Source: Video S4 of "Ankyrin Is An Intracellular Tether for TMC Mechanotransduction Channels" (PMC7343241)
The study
The authors use C. elegans to ask which proteins work with TMC-1, a mechanotransduction channel protein, in touch sensing. One gene studied is unc-44, the worm's only ankyrin gene. They inserted two loxP sites (and GFP) into the endogenous gene so that Cre recombinase can cut it out in chosen cell types.

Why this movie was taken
To check the deletion method. The worm carries the edited unc-44 gene and nuclear-localized Cre under a pan-neuronal promoter (Prab-3::nCre), meant to delete unc-44 in neurons. One worm is filmed in a single greyscale view; no fluorescent signal is being reported. The paper used young hermaphrodites, grown on NGM agar plates. Frame interval, real duration and scale are not given; many frames in the file are repeats.

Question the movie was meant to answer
How does a worm with this genotype move?

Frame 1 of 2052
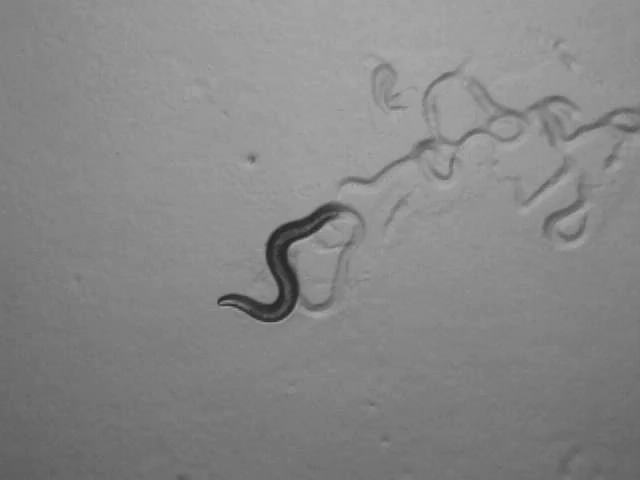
A crawling C. elegans is a neuromuscular wave generator. Cholinergic motor neurons contract the body-wall muscle on one side while GABAergic neurons relax the opposite side, and passing these alternating dorsal and ventral bends along the body pushes the worm over agar. Proprioceptive feedback helps carry each bend to the next segment, and command interneurons choose between forward and backward travel. UNC-44 ankyrin links membrane proteins to the spectrin skeleton inside neurons. From other work, unc-44 mutants have misrouted axons and are uncoordinated, so Cre-driven loss in neurons alone should test how far movement depends on neuronal ankyrin.

At the start, this worm holds an S-shaped posture with deep bends of opposite sign, so its muscles can bend the body in both directions. The pale, blunt tip is probably the head, with the thin opposite end the tail, which still lies against a groove in the agar. The grooves behind it include loops, kinks and short isolated stretches rather than one even sine wave. If this worm made them all, it has been turning or reversing often, but another worm or handling could have left some. Posture alone cannot show whether bends propagate; that needs the coming frames.

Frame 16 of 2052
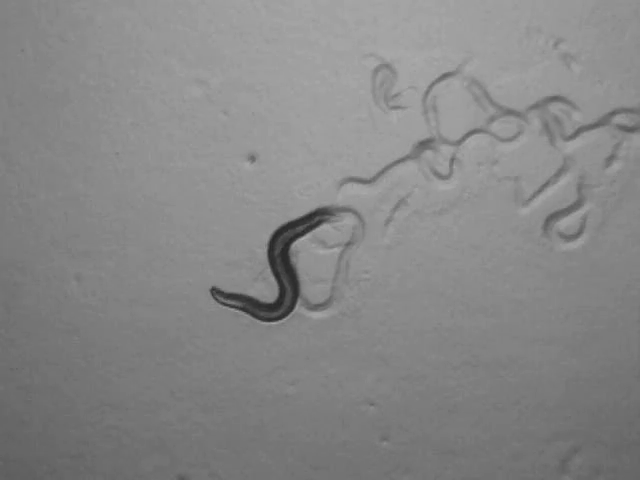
The worm's head motor circuit is active: head and neck muscles swing the tip from a slight bend on one side to the other, so that it now points toward the inner side of the large bend behind it. The tip also reaches a little further onto unmarked agar, which supports calling this end the head.

The rest of the body changes less. The two deep mid-body bends hold almost the same place on the agar, while the curve near the tail flattens and the tail appears to draw forward slightly. That fits a short forward slide along the body's own path, since in normal crawling bends stay nearly fixed on the ground as the body passes through them. The advance is only a small fraction of a body length, so a head swing with local tail straightening is also possible. Motor output therefore reaches the head muscles and probably the posterior ones, but a full travelling wave is not yet shown, and without a time scale slowness cannot be judged.

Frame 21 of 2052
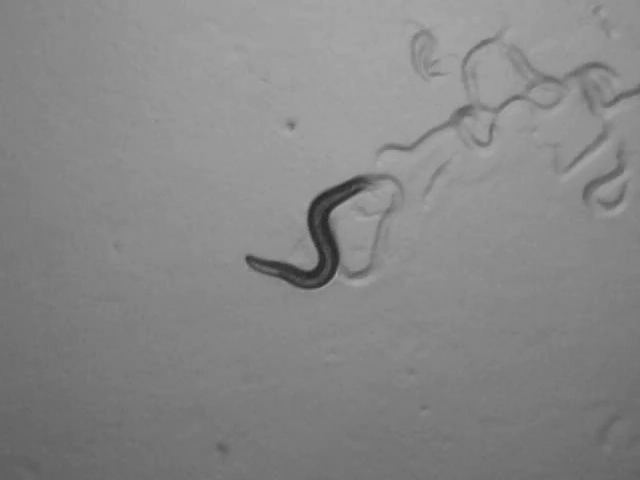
The head motor circuit makes only a small adjustment while the body muscles hold their posture. Measured against the speck and grooves in the agar, the head tip reaches forward by a few percent of body length and its slight hook straightens, so the muscles that bent the tip have probably relaxed or their opponents have contracted. The two mid-body bends and the tail keep their places on the agar. The whole scene moves because the plate or camera was shifted, not because the worm travelled.

No bend wave passes down the body over this interval. The held bends could mean that motor neurons keep the same muscles active, or simply that agar friction and the stiff cuticle hold the shape; this view cannot separate them. The interval covers only five frames, some possibly repeats, so a pause this short could occur in a normal worm and cannot yet be attributed to neuronal UNC-44 loss.

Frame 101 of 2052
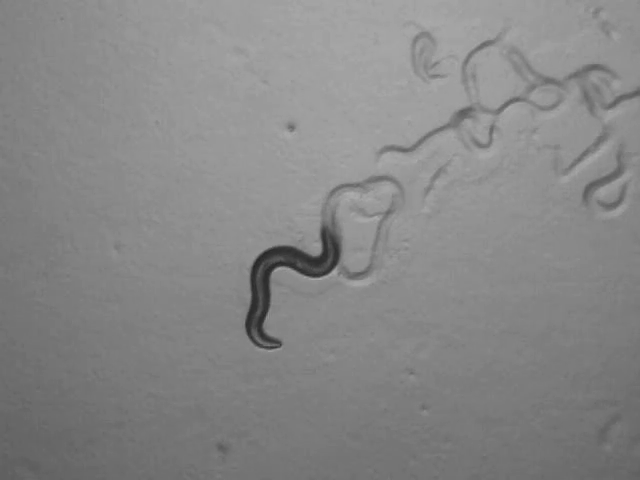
The forward-crawling circuit is now working: the worm passes bends backward along its body and advances by about 40% of a body length, confirming that the pale leading end is the head. Head and neck muscles first curl sharply to one side, and successive body segments then take up that bend as they move through it. This fits motor neurons relaying contraction from segment to segment, probably through proprioceptive feedback. The tail follows, leaving a groove along the path its own body occupied. The older mid-body bend slips sideways by roughly half to one body width, so its grip on the agar is not perfect.

The head later swings back through a shallow opposite bend and hooks again to the first side. This unequal bending turns the path by roughly a right angle. A normal worm can steer this way, so uneven motor drive from neuronal UNC-44 loss remains a guess. The earlier stillness was only a brief pause, and this worm is not paralysed.

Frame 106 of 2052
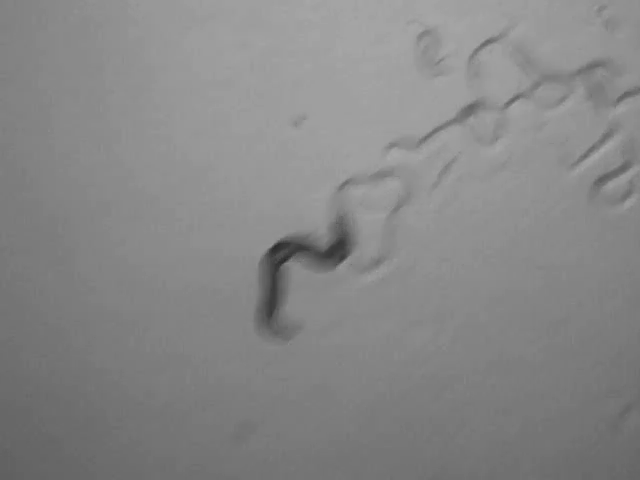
The worm holds its crawling posture, with no resolvable passage of a bend along the body. The hooked head, the first body bend and the opposite bend near the tail all keep their places relative to the worm's own groove. The whole plate or camera is moving, and the smearing falls on speck, grooves and worm alike, so the apparent displacement is not locomotion, and a head movement smaller than about a body width would be hidden.

Over so few frames, some possibly repeats, this stillness does not show that the motor circuit has stopped. Body-wall muscles may be holding their contraction between steps of the wave, or the wave may be advancing too little to detect. The jolt is also a possible mechanical stimulus, but no reversal or other escape response is visible yet. This interval therefore adds nothing for or against a movement defect from neuronal UNC-44 loss, and the earlier evidence of forward crawling stands.

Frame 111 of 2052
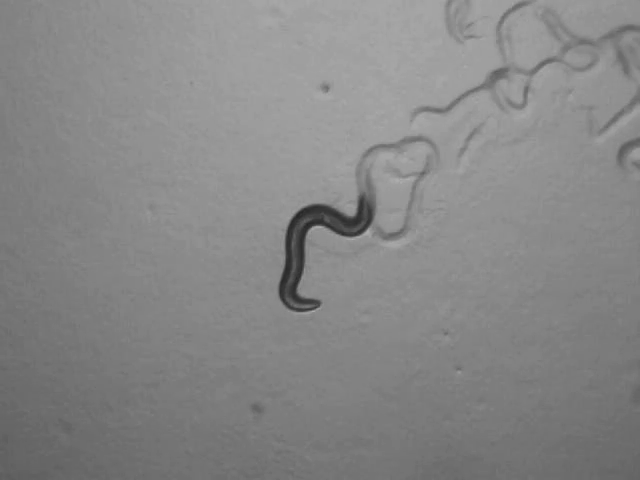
The worm is still creeping forward in its crawling posture, but more slowly than before the jolt. Now that the plate is steady, the groove and agar speck give a fixed reference: the tail has drawn forward by about 2% of body length, and the hooked head has moved outward by about 1%. The body bend and the opposite bend near the tail stay almost fixed on the agar, so the worm is sliding through its own bends with little slip. The head remains hooked to the same side as the main body bend, so the earlier blur hid no lasting head swing.

The advance is less than half of what the worm made in an equal number of frames just before the jolt. The forward motor circuit has therefore slowed, not stopped. The jolt has not been followed by a visible reversal, which makes an escape response less likely. That does not show defective touch sensing, because the stimulus was uncontrolled and the elapsed time is unknown. A slowing this short cannot be tied to neuronal UNC-44 loss.

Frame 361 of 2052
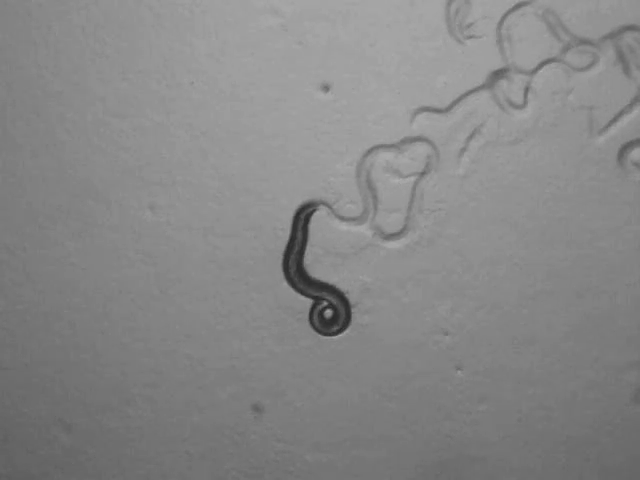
The worm's forward circuit keeps running, slowly at first. The worm relays the hook at its head backward as a body bend, while the tail follows its own groove for about 40% of a body length. The head then swings to the opposite side, but the contraction keeps deepening and spreading into the neck until the anterior body closes into a loop against itself. The body bend behind the loop opens out and shifts on the agar.

This loop goes well beyond an ordinary steering swing. It probably reflects sustained muscle drive on one side with weak opposing contraction or inhibition, as misrouted motor axons could produce. It also resembles an omega turn, a normal reorientation, though no reversal preceded it here; whether it resolves will help separate the two. Because the loop is opposite to the earlier hook, a fixed one-sided bias is less likely. It also makes it more plausible that this worm made the looped grooves behind it.

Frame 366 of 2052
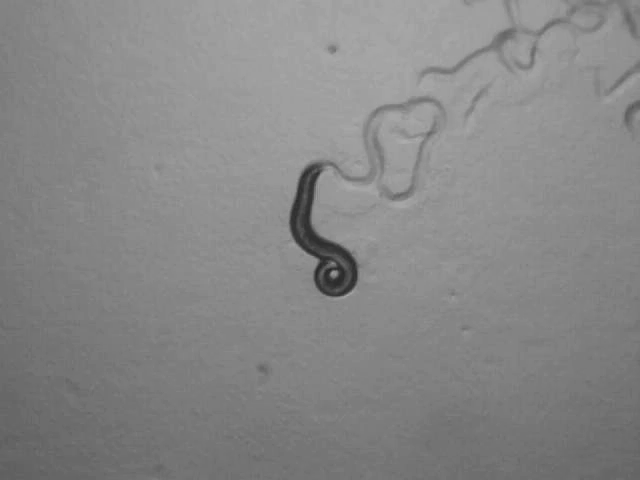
The worm holds its anterior coil: the neck stays closed against the body, and neither the loop nor the bend behind it travels along the worm. Matched to the agar specks, the loop, body bend and tail all keep their places, so the shared displacement comes from the plate or camera and not from crawling. The small gap inside the loop changes shape slightly, which could be a minor adjustment of the head tip but is close to the limit of resolution.

Body-wall muscles on the inner side of the coil are probably still contracted, although friction and adhesion between the touching body surfaces could also hold it closed. A normal omega turn usually has the head slide past the body and straighten out. No such exit has begun, but the interval is too short to separate a turn in progress from abnormal coiling caused by neuronal UNC-44 loss.

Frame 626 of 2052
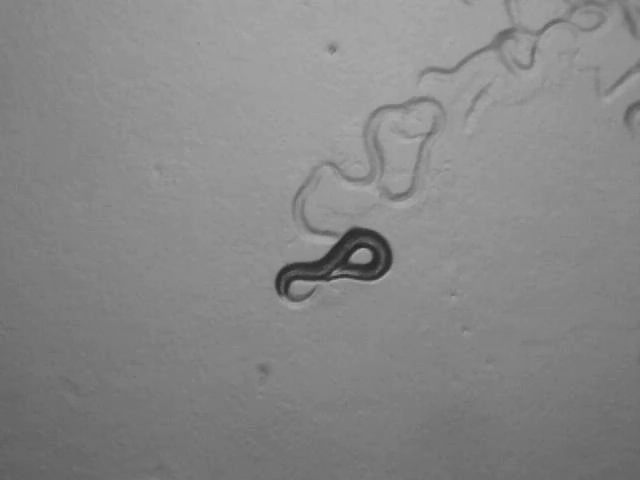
The worm's forward wave keeps running while it is coiled, so propulsion works but carries the worm around in a circle. After a slow start, its tail follows the body's path for roughly one body length, yet the worm stays near the same spot. The bend made by the anterior loop is passed backward, and the head slides along the inner body wall and past the posterior body. The first coil therefore opens by forward crawling, which rules out lasting adhesion between its surfaces.

The head does not then straighten away, as it usually does when leaving an omega turn. After only a shallow opposite bend, the neck bends deeply to the same side again, forming a second, wider loop whose head end meets the body. Repeated coiling makes a single reorientation less likely and suggests unbalanced dorsal-ventral drive. Since the earlier hook faced the other way, this bias is probably temporary. Miswired motor neurons lacking UNC-44 could explain it, but without the control that remains an inference.

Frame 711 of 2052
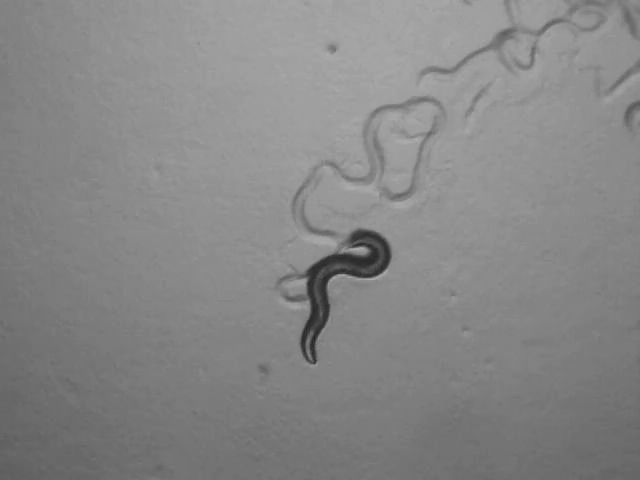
The worm leaves its second coil by ordinary forward crawling, as its head and neck muscles switch to bending the other way. The head peels away from the posterior body, turns outward onto unmarked agar and keeps advancing, about 40% of a body length in all, at a fairly even pace. The loop stays nearly fixed on the agar while the body feeds through it, and the tail leaves its hooked groove and follows into the loop, so bends are still being passed backward with little slip.

Once clear, the neck makes shallower bends of alternating sign. Motor drive to both sides is therefore available, and the bias behind the coils was temporary, not a fixed failure of the opposing muscles. The delayed straightening resembles the exit from an omega turn, which weakens the earlier suggestion of persistent coiling. Two deep coils in succession could still reflect miswired motor neurons lacking UNC-44, but propulsion and wave propagation look intact here.

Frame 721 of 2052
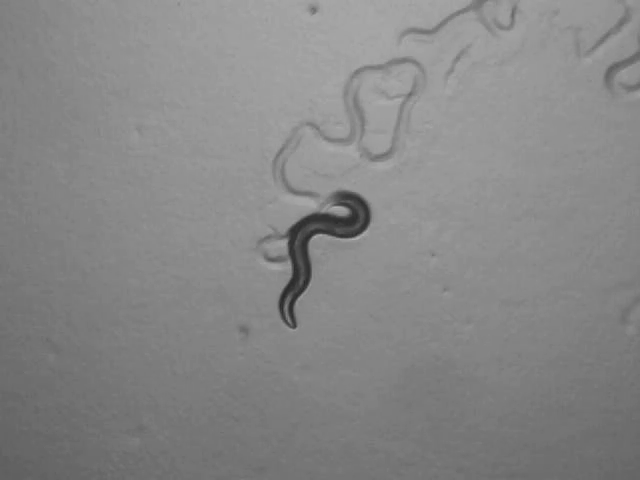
The worm keeps crawling forward after leaving its coil, a little more slowly than during the exit. Matched to agar specks and its own grooves, the tail feeds further into the rear loop by roughly 3-4% of body length, and the head tip advances by about 2% onto unmarked agar. The rear loop and the body bend themselves stay almost fixed on the agar, so the worm is sliding through its own bends with little slip. The large common shift is the plate or camera moving, and the jolt does not visibly interrupt the crawl.

The shallow bend just behind the head also shifts slightly, so head and neck muscles are probably making a small steering adjustment. The worm has neither reversed nor closed the neck into another coil. The tail loop persists because the body has not yet fed through it, so it is a remnant of the earlier turn and not a new contraction. Steady forward feeding over this short interval shows that the wave still runs, but it says little for or against a motor defect from neuronal UNC-44 loss.

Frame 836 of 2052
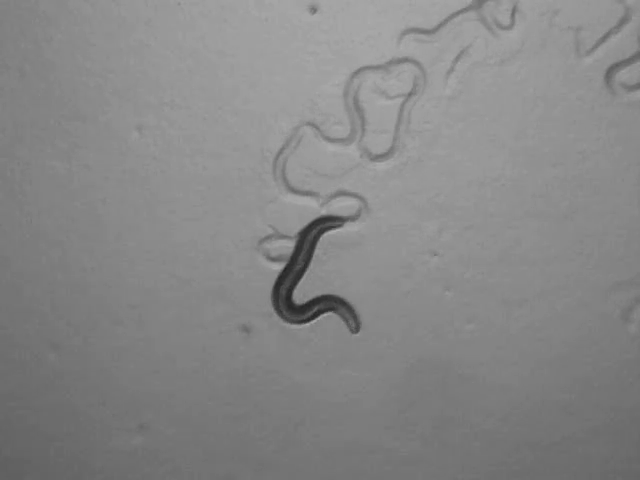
The worm's forward circuit slows, then picks up again, and this time its head motor neurons switch sides before a deep bend can close into a coil. Head and neck muscles contract progressively on the side opposite the loop still held at the tail, until the head hooks back beside the neck. The head then swings out fairly quickly and bends the other way, while the segments behind keep the hook as a body bend. The tail feeds out of the old loop along its groove, an advance of roughly 35–40% of a body length.

Deep contraction is thus possible on both sides and can be ended on time, which further weakens the idea of a fixed bias or obligatory coiling. The shallow mid-body bends flatten and the body slips sideways slightly, so not every bend is passed back faithfully. The hook turns the path by about a right angle. Such large head bends could reflect miswired neurons lacking UNC-44, but normal steering can also produce a sharp turn, so the control is still needed.

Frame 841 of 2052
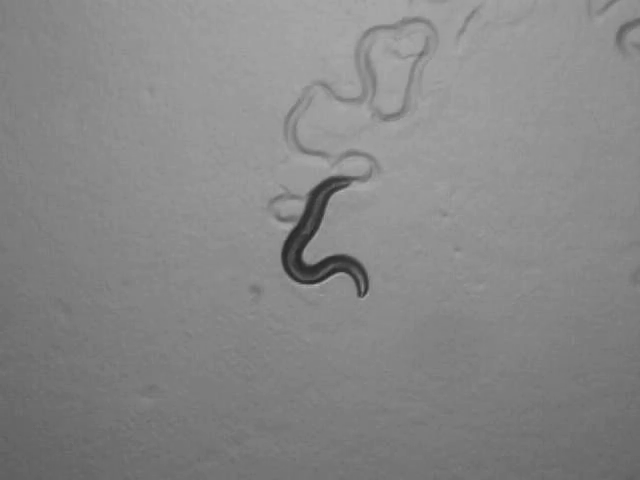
The worm's forward circuit is still running: its head and neck muscles deepen the new bend, opposite to the large body bend behind it. Measured against the agar specks and grooves, the head tip curls a little further inward and advances by a few percent of body length. The tail draws forward along its groove by a similar small amount, while the large body bend stays nearly fixed on the agar. That fits the body sliding through its own bends with little slip. Most of the apparent displacement is the plate or camera moving.

The head motor neurons are therefore probably still driving the side they switched to, and the opposing muscles are relaxing or being stretched. This is the normal alternation that starts each crawling wave. The bend is moderate, so it cannot yet be told whether it will be passed back as an ordinary wave or tighten into another coil. It adds little for or against a defect from neuronal UNC-44 loss.

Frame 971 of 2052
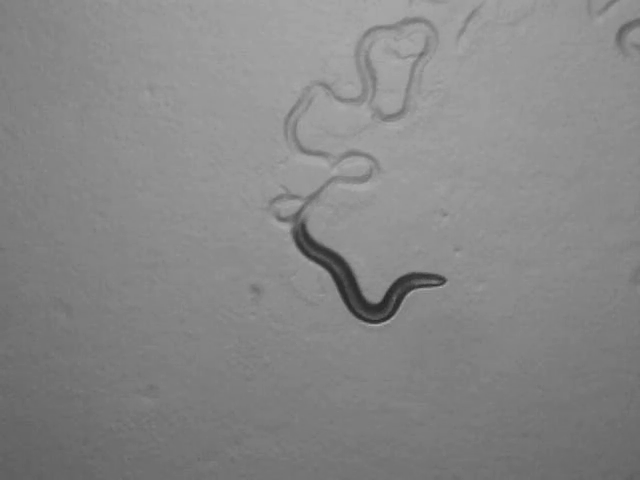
The worm's forward circuit now runs through a sequence of alternating waves, with its head motor neurons switching sides twice and neither bend closing into a coil. The head first leaves the bend seen earlier and hooks to the opposite side, the same side as the large body bend. It then opens outward and bends back shallowly. The new hook stays nearly fixed on the agar and becomes a body bend as the neck and trunk feed through it. The tail follows for about 30% of a body length, without an obvious pause or reversal.

Toward the tail, the waves are less well held: the earlier head bend flattens as it passes back, and the large body bend slips inward by roughly a body width, cutting the corner. Weak posterior muscle drive could explain this, as could poor grip on the agar. Deep head bends thus do not always become coils. If this is the knockout, neuronal UNC-44 loss leaves rhythm and propulsion working; subtler defects need the control.

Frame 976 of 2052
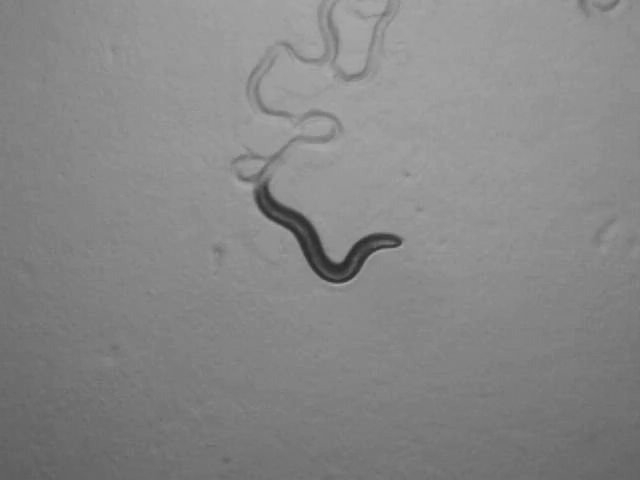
The worm's forward advance stalls, and its head draws back slightly. Matched to the agar specks, the head tip ends about 3% of body length behind its earlier position, while the large body bend and the tail keep their places to within measurement error. The neck's arch looks a little more rounded, so head and neck muscles may simply be bending the tip inward. Alternatively, the command interneurons may be starting to switch the motor circuit toward backward travel. A reversal would have to push the tail back into its groove, and that is not resolved here, so neither reading is settled.

The rest of the displacement is the plate or camera moving. The retraction seems to begin before most of that shift, which argues against the jolt as its trigger. Such a small withdrawal is within normal behaviour and adds little about neuronal UNC-44 loss.

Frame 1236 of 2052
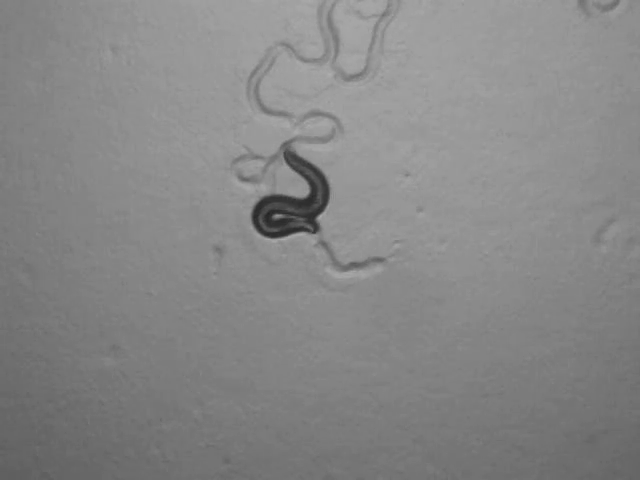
The worm's command interneurons have switched it into a sustained reversal, settling frame 976 in favour of backward travel. The pale head backs out of a freshly exposed groove for roughly half a body length, while the thin tail leads. From other work, AVA and related interneurons drive backward travel through A-type motor neurons.

The tail muscles curl the tip into a hook instead of sending it back along its old groove. The bend is carried forward through the body as the worm backs up, and closes into a loop when the tail meets the body. The tail then pushes past, bends the other way and partly straightens, leaving a tight hairpin with the head against the body.

Strong bending at the tail makes the generally weak posterior drive suggested at frame 971 less likely. Leaving the old track is not abnormal in itself: in the companion movie, probably the same strain without Cre, the tail also leaves its track when the worm backs up. That worm, however, keeps an open S-wave and does not loop. Closing the tail against the body is therefore the more telling sign of poor coordination. Miswired motor neurons lacking UNC-44 could cause it, but one worm of each kind cannot prove it.

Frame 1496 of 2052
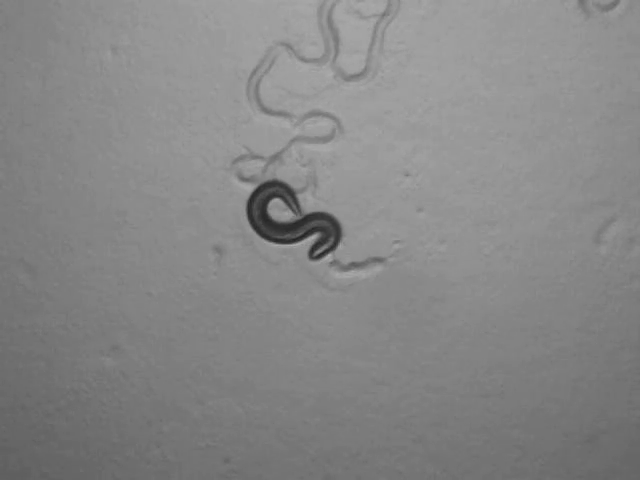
The worm switches back to forward travel, curls its head into a closed coil, stalls there, then reverses out. At first its tail draws along the body's own path, leaving a fresh groove, for nearly half a body length. Head and neck muscles meanwhile contract on the side opposite the hairpin and keep shortening until the head is tucked inside a tight spiral. As the tail stops, the gap inside the coil widens. It narrows again as the tail begins to push back, so the final tightening comes with the switch to backward travel and need not mean that anterior contraction outlasts propulsion.

Next, the head is pulled partly out of the coil as the thin tail pushes backward. After a short distance close beside its new groove, the tail bends in toward the body and almost closes another loop, as in the previous reversal.

Coils now form at either end, in both directions of travel, with the worm barely leaving the spot. Head coils alone are weak evidence, because the companion worm, probably the no-Cre control, also closes its head against its body and then crawls away. The repeated tail looping and lost travel are more suggestive of poor dorsal-ventral coordination, probably reflecting miswired motor circuits lacking UNC-44, although muscle power and direction switching remain.

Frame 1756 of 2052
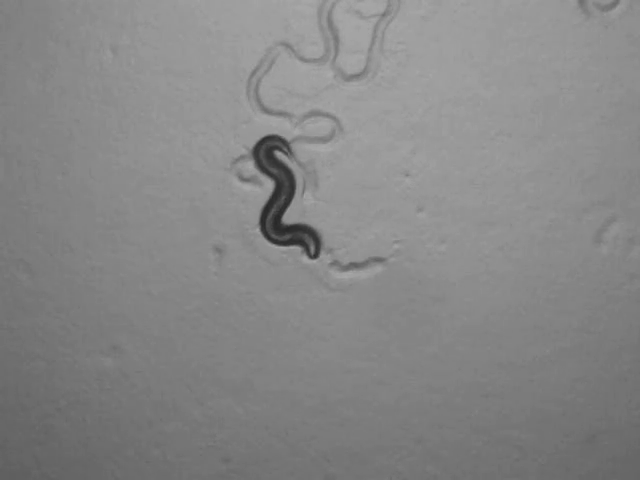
The worm's tail-end coil closes completely, holds, then opens into a chain of alternating bends without carrying the worm far. Continuing its reversal, the worm brings its tail into contact with the body and stalls. The loop then widens, the tail breaks free, and the rear body swings outward over older grooves. The head straightens and hooks again, yet stays within roughly 10% of a body length of its place.

The main body bend comes to lie nearer the head, which fits a weak backward wave. The tail tip, however, still points headward and moves away from a thin groove it leaves behind, so much of the rear movement is uncoiling and sideways slip, not tail-first crawling along a track. Muscles on opposite sides can therefore still alternate along the body, but their bends are poorly converted into travel. That agrees with disordered motor wiring after neuronal UNC-44 loss, although poor grip on the agar could contribute.

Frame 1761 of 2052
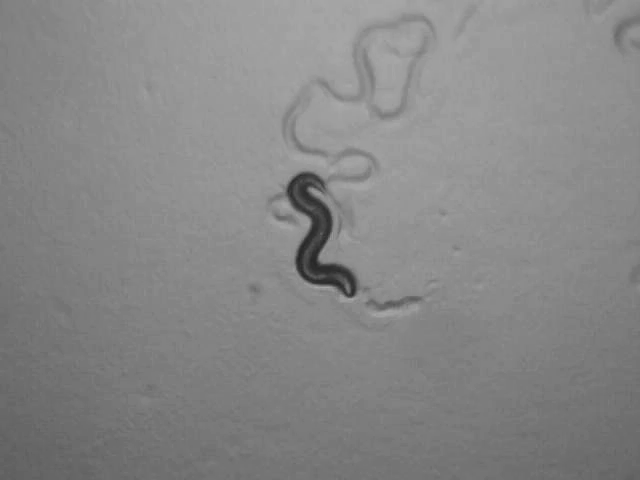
The worm's body muscles are still reshaping its chain of alternating bends. Matched to the agar specks and grooves, the rear bend and tail hook slide outward, away from the head, while the bend behind the head flattens and the head begins to straighten. These changes are small, only about 1–2% of body length over this interval, but they continue at about the same pace as just before it. The large displacement is shared with the plate, so it comes from the plate or camera moving and is not travel.

The rear body is therefore still shifting tailward, while the muscles that hooked the head are probably relaxing or being overcome by the opposite side. Movement of both ends together shows active drive along the body and not a posture held passively by agar and cuticle. Neither end has begun to close into a new loop, and the command circuit's next direction cannot be read yet. The interval spans only five frames, so it neither adds to nor weakens the case for a coordination defect from neuronal UNC-44 loss.

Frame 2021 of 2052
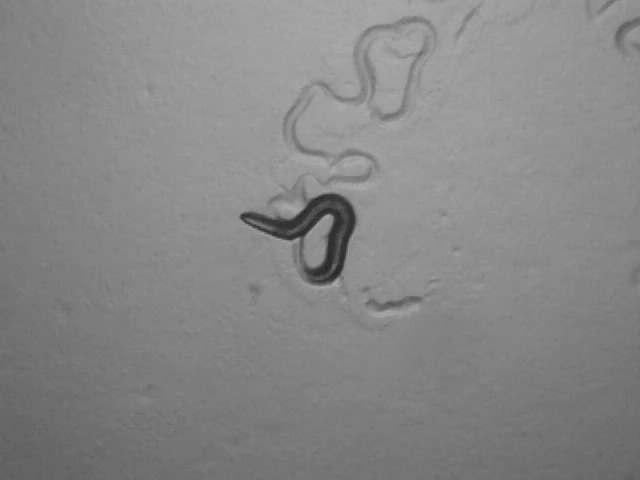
The worm's command circuit switches back to forward travel, and the worm crawls out of its own coil. Head and neck muscles first hook the head toward the body and close a narrow hairpin. The head then slides along the body's flank toward the tail, slows as the two ends meet, and crosses beyond it faster. The tail unhooks and follows for most of a body length, exposing a groove, while the basal bend of the hairpin stays nearly fixed on the agar. Bends are therefore passed backward with little slip, unlike the poorly converted bends at frame 1756.

The neck bends deeply to the same side twice, nearly circling, before the head switches sides and straightens outward. A reversal followed by this exit resembles a normal omega turn, which weakens coiling alone as evidence of a defect. Repeated coils with little net travel still suggest poor dorsal-ventral coordination, probably from miswired neurons lacking UNC-44. Propulsion survives, but attributing the coiling to the deletion requires the control.

